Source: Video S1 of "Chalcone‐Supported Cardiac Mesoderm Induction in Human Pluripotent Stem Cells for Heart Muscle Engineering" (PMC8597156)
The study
The authors direct human embryonic stem cells (HES2 line) towards heart muscle cells in 2D culture. Their standard protocol, ABCF+I, uses activin A, BMP4, CHIR and FGF2 for the first 3 days (mesoderm induction), followed by the Wnt inhibitor IWP4. They test what happens when BMP4 is left out or replaced by small molecules called chalcones.

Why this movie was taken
It shows a living culture on day 22 of the protocol with BMP4 omitted (ACF+I), for comparison with cultures given BMP4 or a chalcone. It is a single transmitted-light view; no fluorescent marker is described for it. The label "No BMP4" is printed at lower left, and the movie opens on a black frame carrying only this label. No clock or scale bar is visible in the frames supplied; frame interval, playback speed and scale are not stated. Many frames are repeats (about 48 of 384 are distinct).

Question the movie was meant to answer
What do the cells look like on day 22 without BMP4, and is there any spontaneous beating?

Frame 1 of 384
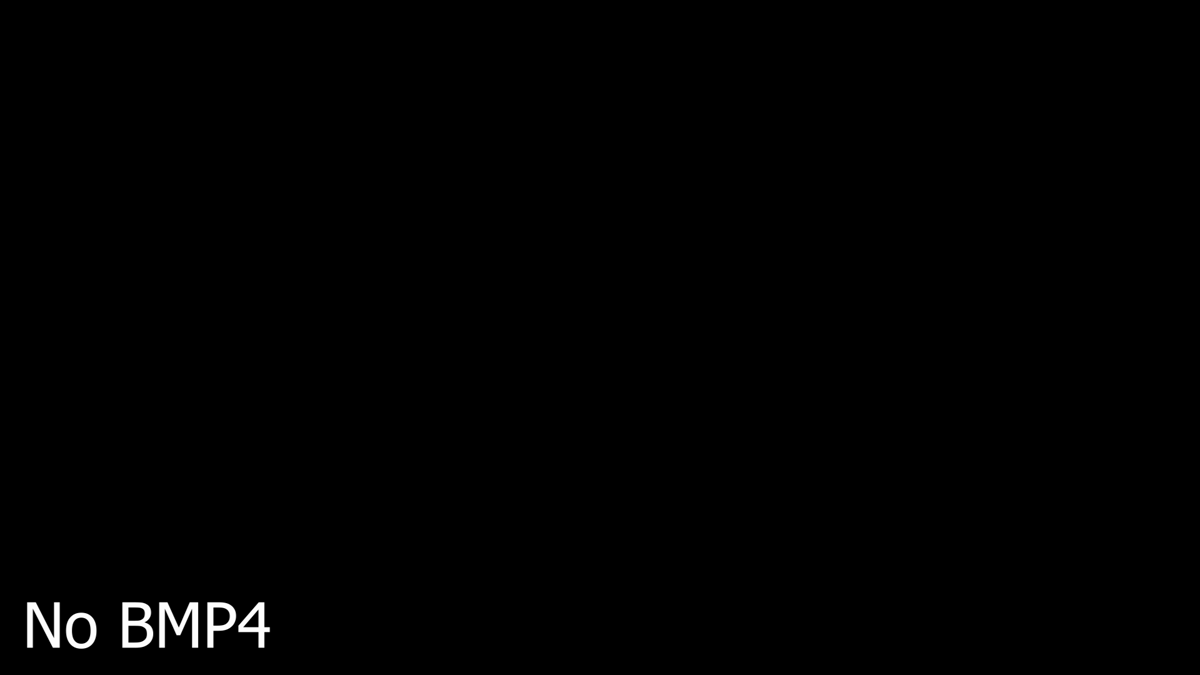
The system is a 2D culture of human embryonic stem cells (HES2) pushed toward heart muscle. In such protocols, activin/Nodal signalling, Wnt signalling (switched on by CHIR, which inhibits GSK3 and so stabilises β-catenin) and FGF2 take pluripotent cells into a primitive-streak-like mesoderm. BMP4 acts through its receptors and SMAD1/5/8 to bias that mesoderm toward cardiac rather than endodermal or other fates. IWP4 then blocks Wnt secretion, because Wnt must fall for cardiac progenitors to proceed. In successful cultures, cardiomyocytes assemble sarcomeres, couple through gap junctions and depolarise spontaneously; calcium released in each cycle drives contraction, so clusters twitch rhythmically and tug on neighbours, usually well before day 22.

This culture lacked added BMP4 during induction, so the test is whether the remaining signals, perhaps with BMP made by the cells themselves, suffice for working muscle. That is not a foregone conclusion: in other work, floating aggregates given only CHIR and then a Wnt inhibitor became about half cardiac, with no BMP4 added (PMC4264033). Beating would show functional cardiomyocytes; stillness would fit failed cardiac specification, but could also mean muscle that is quiescent, or lies outside this field.

The cells' state cannot yet be judged: the opening frame is black and carries only the "No BMP4" label, so it shows neither their form nor their movement, and its darkness says nothing about survival.

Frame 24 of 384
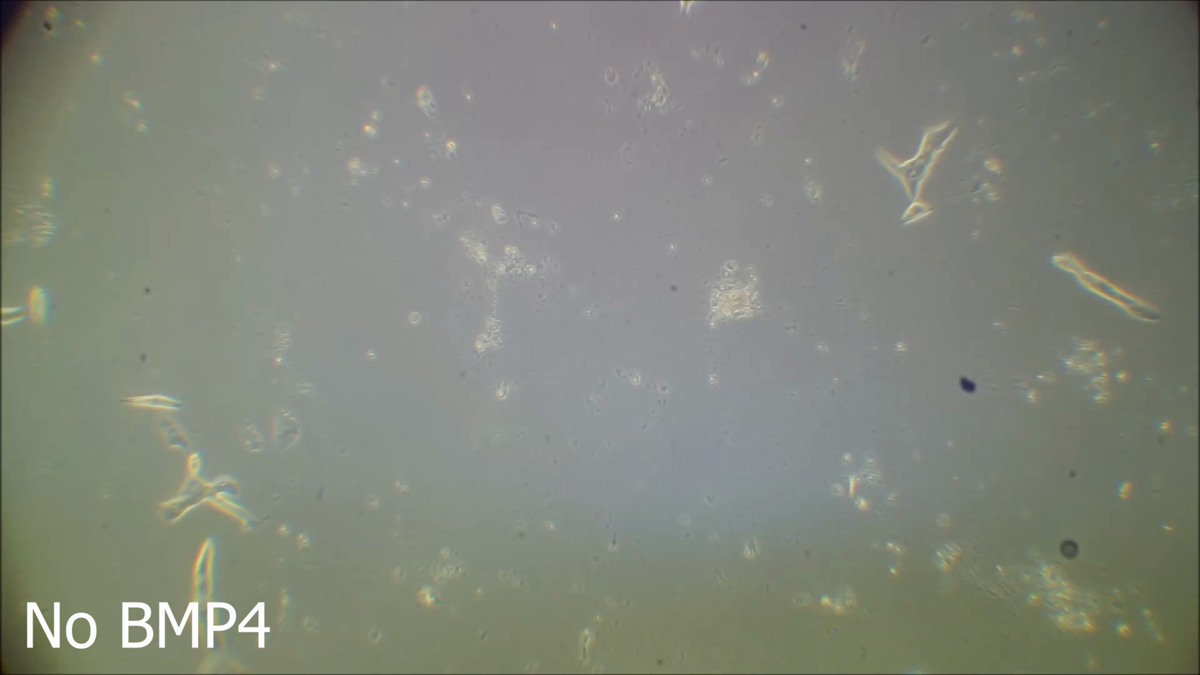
Without added BMP4, this culture holds very little tissue by day 22, and most of the substrate looks bare. A few elongated or branched cells remain, singly or in small groups, spread and tapering, so they are probably still attached and alive. Between them lie granular clumps and small rounded bodies, most likely remnants of dead or detaching cells.

The cells may have died after failing to settle into a supported fate: CHIR and activin can start mesendoderm formation, but with too little BMP/SMAD1/5/8 signalling, cardiac progenitors may not form or survive once IWP4 lowers Wnt. Poor attachment or detachment of a sheet could leave the same picture. The survivors' spindle shapes suggest stromal or mesenchymal cells, but shape alone cannot exclude isolated cardiomyocytes.

No dense network that could contract together is visible. This first view of the cells cannot yet show whether any beat.

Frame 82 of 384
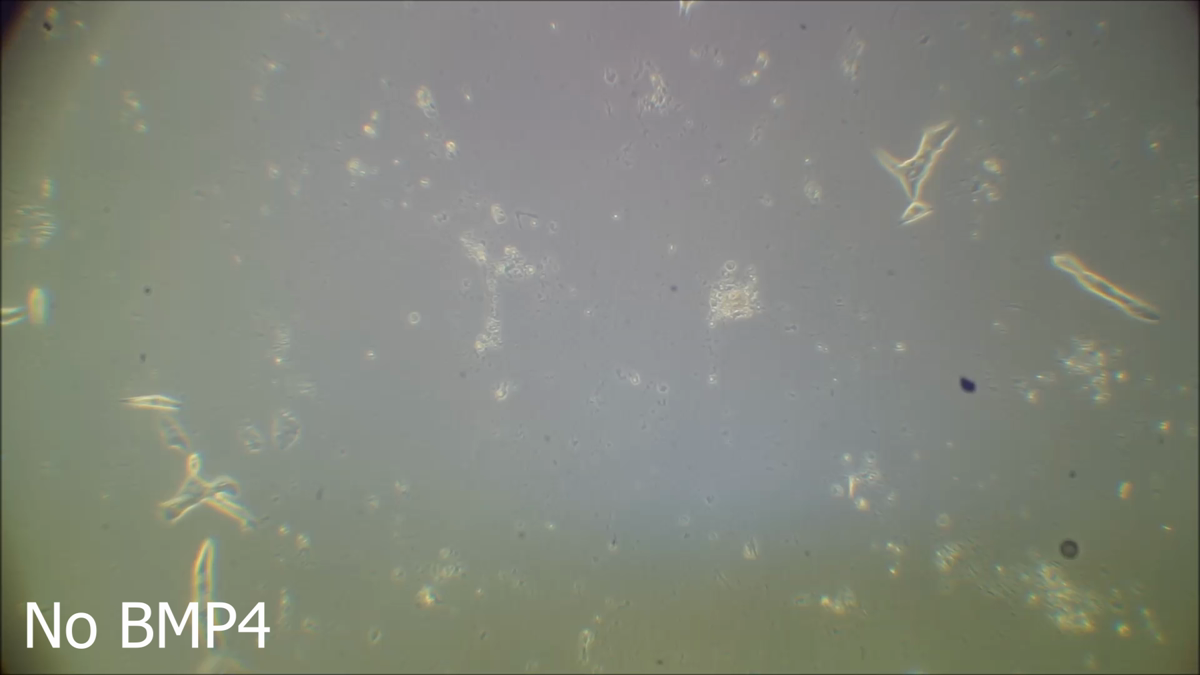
No contraction is visible in this culture so far: the spindle-shaped and branched cells keep the same outlines, and neither their tips nor the granular clumps beside them shift. A beating cardiomyocyte would shorten along its length as calcium frees actin for myosin, tug at its attachments and then relax, and none of these cells shows that cycle. This weakens the possibility that the survivors are active isolated cardiomyocytes and fits non-muscle cells, though quiescent or immature muscle would look the same.

The clumps also stay put, so they are probably stuck to the substrate, but their stillness does not prove they are dead. The many near-identical frames mostly mean that the scene is still, because the paper's companion movie of a culture given BMP4, stored in the same way, shows its tissue contracting about every 59 frames. If both play at the same speed, this interval spans only about one such cycle, so a slower beat could fall outside it, and a very weak one would not show. Crawling or further cell loss normally takes minutes to hours, so this interval may be too short to show either.

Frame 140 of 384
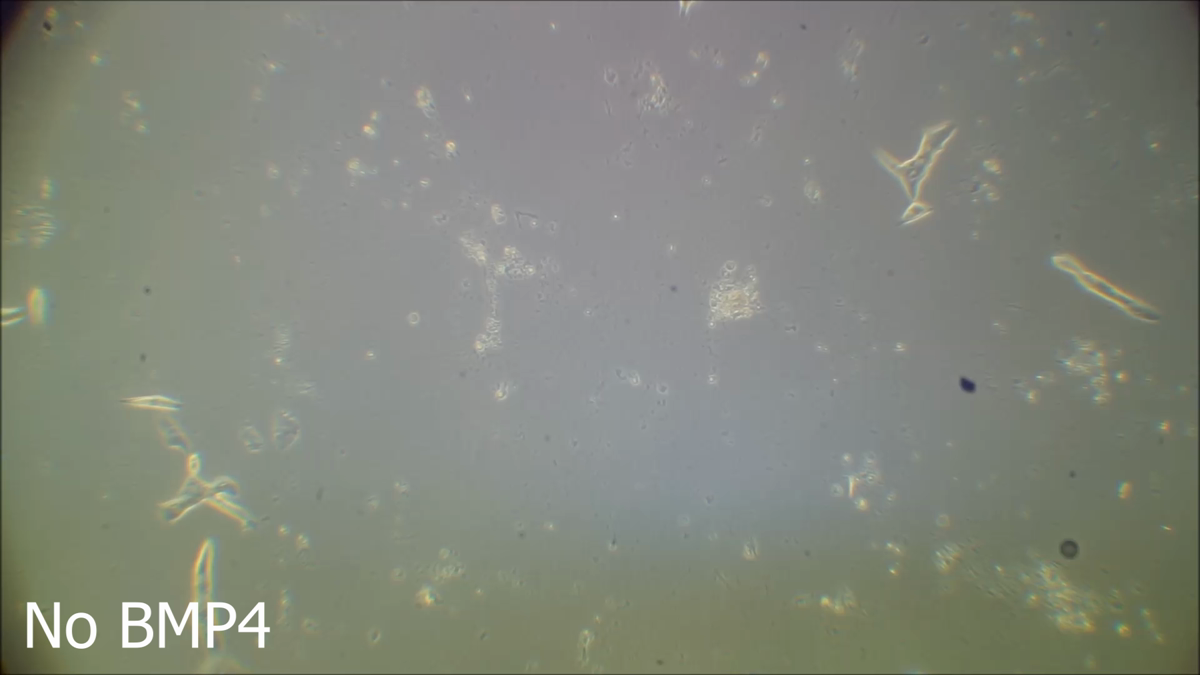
The culture remains mechanically quiet. The spindle-shaped and branched cells keep their length and attachments, and the compact granular clump in mid-field, the closest thing here to a cell cluster, does not pulse or pull on the debris around it. If that clump held coupled cardiomyocytes firing together, calcium-driven shortening should move its edge and then let it relax back. Its stillness therefore fits an aggregate of dead or non-contractile cells, although its interior cannot be resolved.

This modestly strengthens the case that no actively beating muscle is present in this field. It does not show at which step differentiation failed: cardiac mesoderm may never have formed without added BMP4, or early progenitors may have formed and later died. Stillness alone cannot separate these, and markers or earlier time points would be needed. No cell visibly detaches or rounds up, so the heavy cell loss probably happened before filming.

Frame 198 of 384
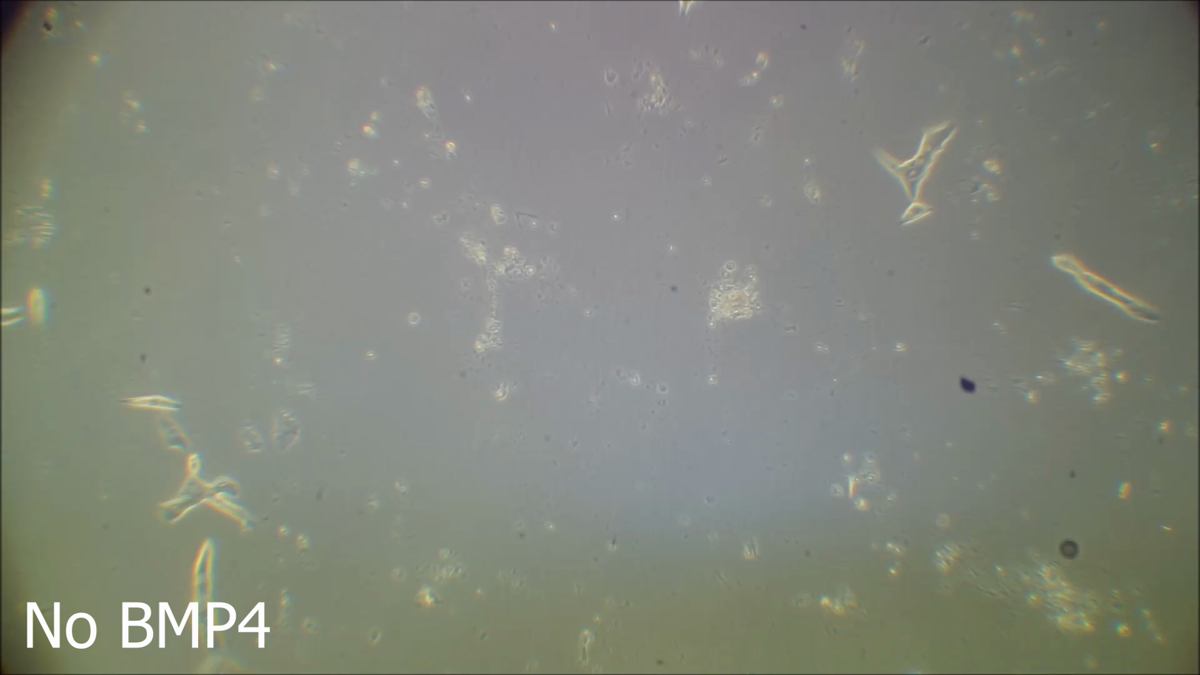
The culture stays at rest, with no sign of a beat. The spindle-shaped and branched cells hold the same length and attachments throughout, and the mid-field clump neither tightens nor relaxes. The small particles among the granular clumps also keep their places and orientations. Loose fragments would be expected to jostle in the medium, so most of this material is probably stuck to the substrate, and nothing is tugging on it: a twitching cell touching any of it should drag it along and let it spring back.

The survivors' steady, tapered shapes suggest that their adhesions and cytoskeleton still hold them spread, which fits living non-muscle cells, although a static outline does not prove viability. The absence of beating still cannot tell failed cardiac specification from later loss of cardiac cells, or from a few quiescent myocytes.

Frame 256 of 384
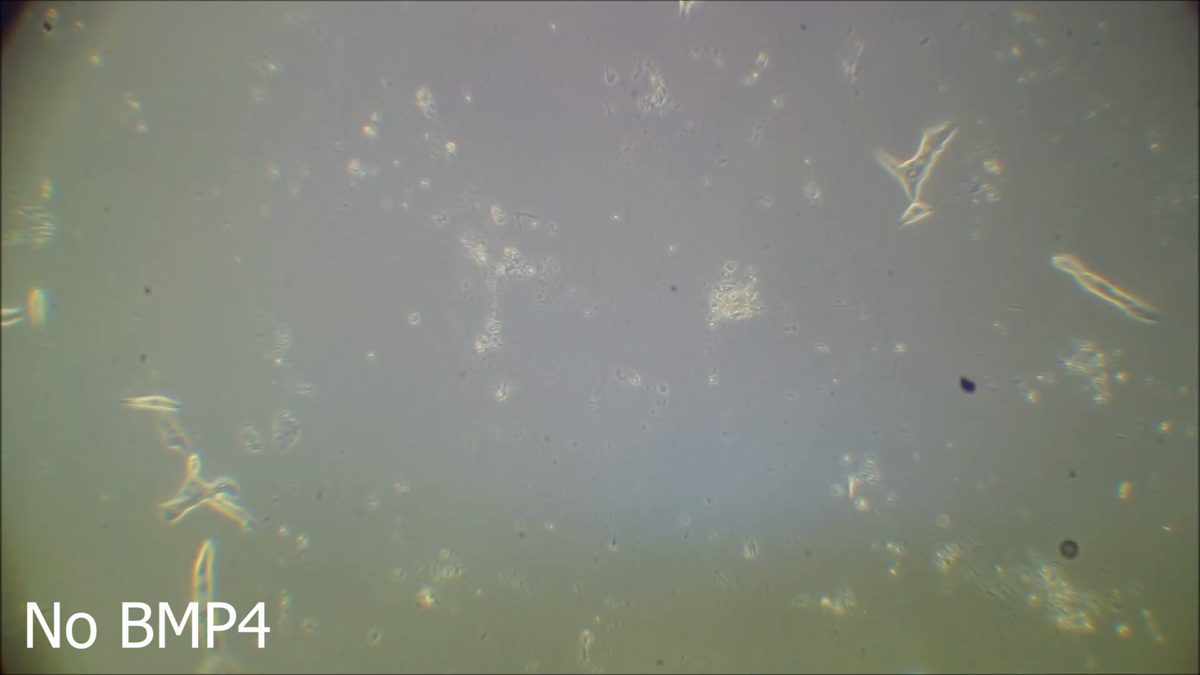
The surviving cells remain mechanically silent: neither the spindle-shaped and branched cells nor the mid-field clump shortens or pulses over this interval. The small fragments beside the granular clumps hold their positions relative to the attached cells, so nothing nearby is pulling on them.

The sparseness of the culture adds one point. The remaining cells sit far apart, so most lack the neighbours needed for gap-junction coupling. Isolation alone would not explain the silence, because in other work single stem-cell-derived cardiomyocytes can beat on their own (PMC3984432), through pacemaker currents and calcium cycling. These separated groups would each have to be quiescent independently, so non-muscle identity is the simpler reading, though still a guess without a cardiac marker such as troponin T. Slow or rare beats also remain possible, since the filmed duration is unknown.

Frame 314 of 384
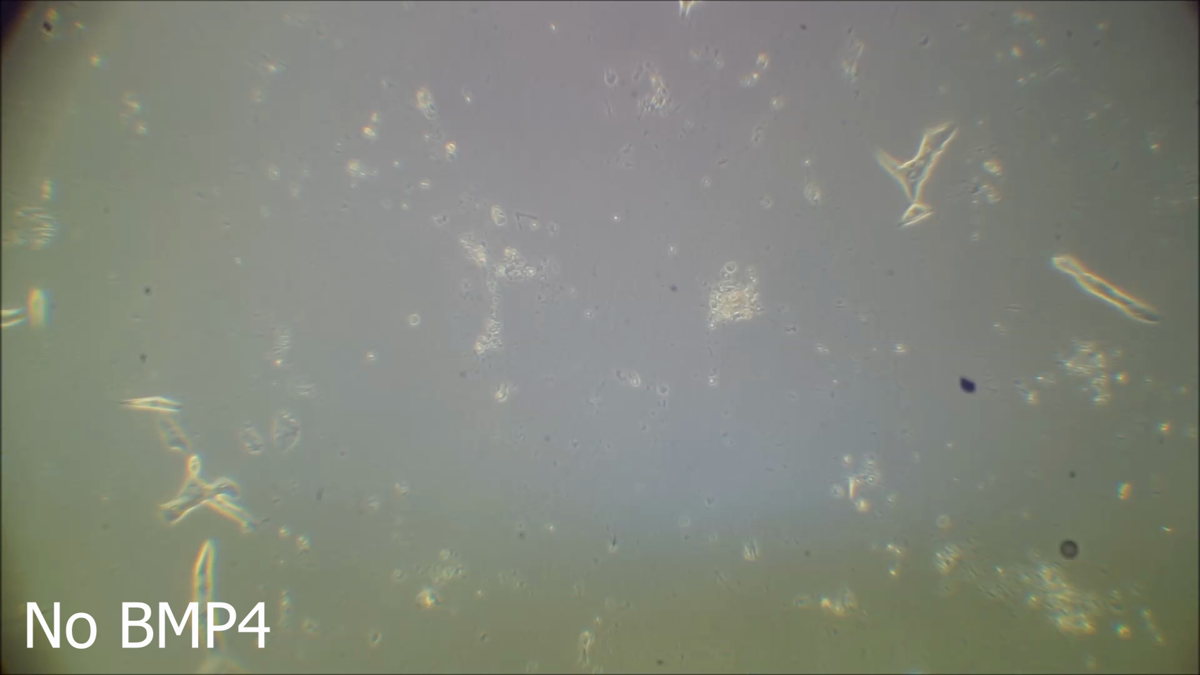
The surviving cells show no activity of their own: none shortens, relaxes, crawls or detaches, and the granular clumps keep their outlines. Cells, clumps and debris do creep together very slightly, by about one hundredth of the long spindle-shaped cell's length, with their spacing kept, so the dish or its support is probably drifting and no cell is migrating. Cell lengths stay steady across the whole interval with no cycle of shortening and recovery. Continuous rhythmic beating in these cells is therefore unlikely, while rare or very weak twitches remain possible.

The small clusters of rounded bodies near the mid-field clump also hold their spacing, so no neighbouring contractile cell appears to be pulling on them. The result still fits a lack of functional cardiomyocytes in this field without added BMP4, but not a particular cause.

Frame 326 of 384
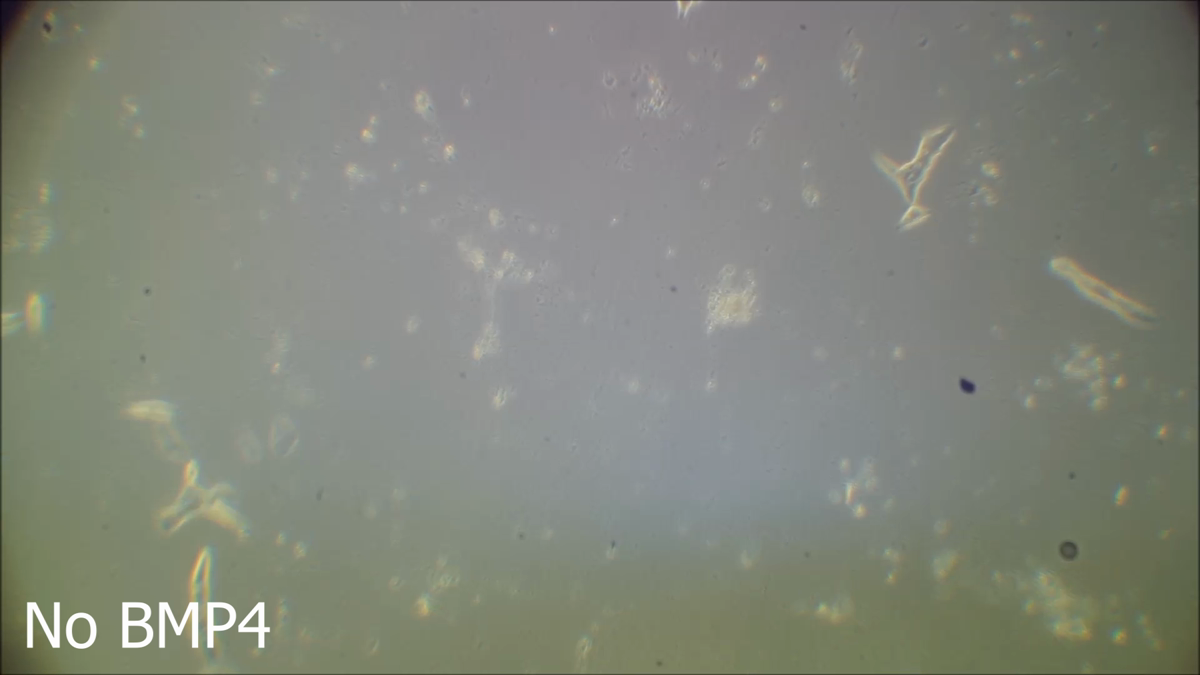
The cells still show no beating. They hold their shapes through most of this interval, and then the spindle-shaped and branched cells, the mid-field clump and the scattered debris all smear together at the end. A contraction would be local: a cardiomyocyte would shorten between its attachments and pull only on what it touches, leaving distant fragments still. Here, widely separated objects with no physical link blur at once, mostly along one direction, while the dark specks stay sharp and so probably lie in the optics. The dish was therefore probably moved or knocked, and the blunted look of some cells is not rounding up or detachment.

The jolt does show that the recording can register abrupt specimen motion. The preceding stillness therefore fits an absence of obvious beating in this field, though weak or rare twitches, and the cause of the failed differentiation, remain unresolved.

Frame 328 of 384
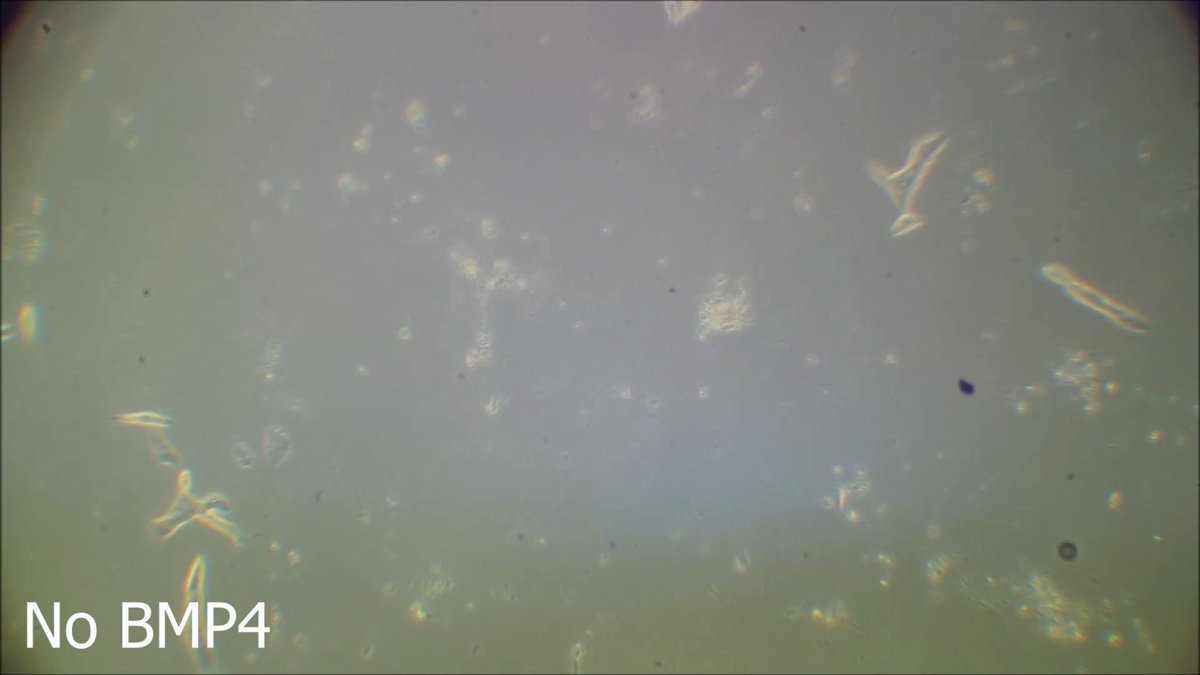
The surviving cells are carried along passively and still do not beat. The spindle-shaped and branched cells, the mid-field clump and the scattered debris all move in the same general direction, by nearly a tenth of the long spindle-shaped cell's length. The paths differ a little across the field because the specimen also turns by a fraction of a degree, but the objects closely keep their arrangement. A contracting cardiomyocyte would instead shorten between its own attachments and disturb only its neighbours. The dark specks in the optics stay almost still, so the dish itself moved.

The lower branched group and the small spindle beside it regain their thin, tapered outlines, including fine tips, which confirms that their blunted look was blur from the movement and not rounding up. The upper branched cell and the mid-field clump are still smeared, so their form cannot be judged yet. The sharp cells remain spread after the jolt, so their adhesions to the substrate probably held. The granular clumps and most of the small rounded bodies travel with the cells without visibly lagging or drifting, which suggests that they too are mostly stuck down, dead or alive. This adds no evidence of functional heart muscle, and cannot show why it is missing.

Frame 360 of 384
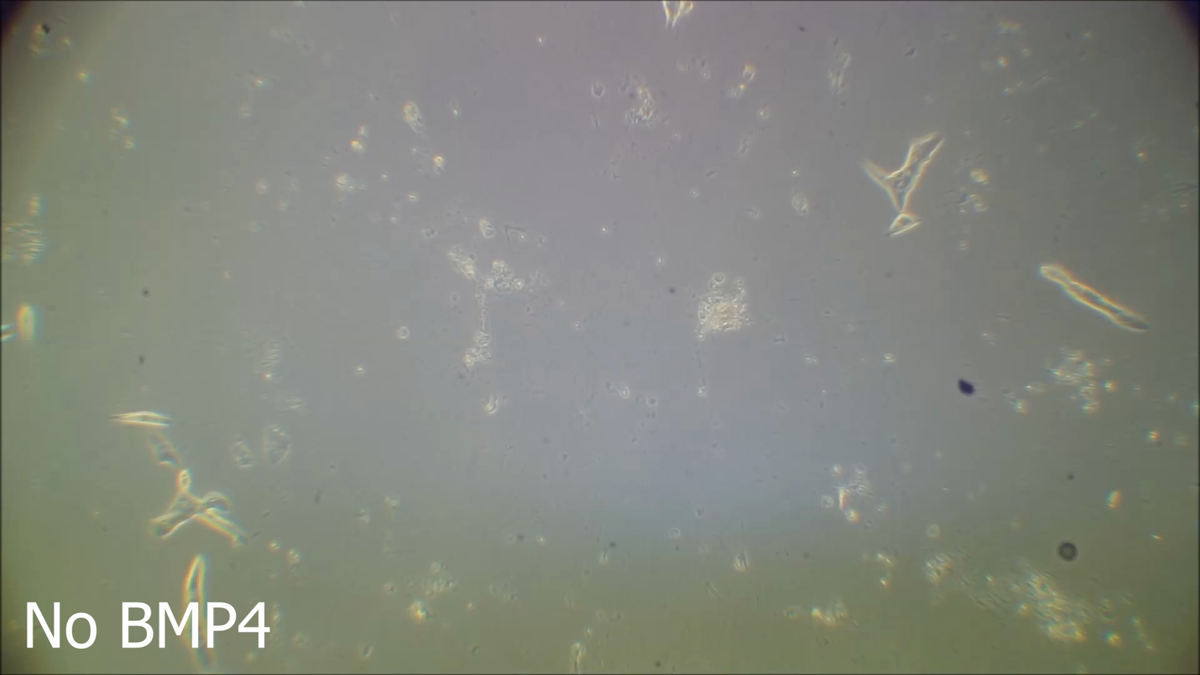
The culture is mechanically quiet again after the jolt, and no cell beats. Between the first moments the dish settles by a small shared shift and the detail sharpens; after that the spindle-shaped and branched cells keep the same length, tips and spacing. In other work mechanical perturbation can set off calcium waves in cardiac muscle cells (PMC7758443), and such a wave can drive a contraction. None follows here, which is weak added evidence against quiescent muscle, since the knock may have been too gentle.

The mid-field clump shows tightly packed small rounded bodies around a denser core, with no visible sheet or aligned fibres, and a thin granular strand joins two of the neighbouring clumps. This looks more like cell remnants, perhaps left along a former cell process, than a coupled contractile cluster, though transmitted light cannot prove death. The upper branched cell now also shows clear, fine tips, so these survivors too stayed spread through the jolt.

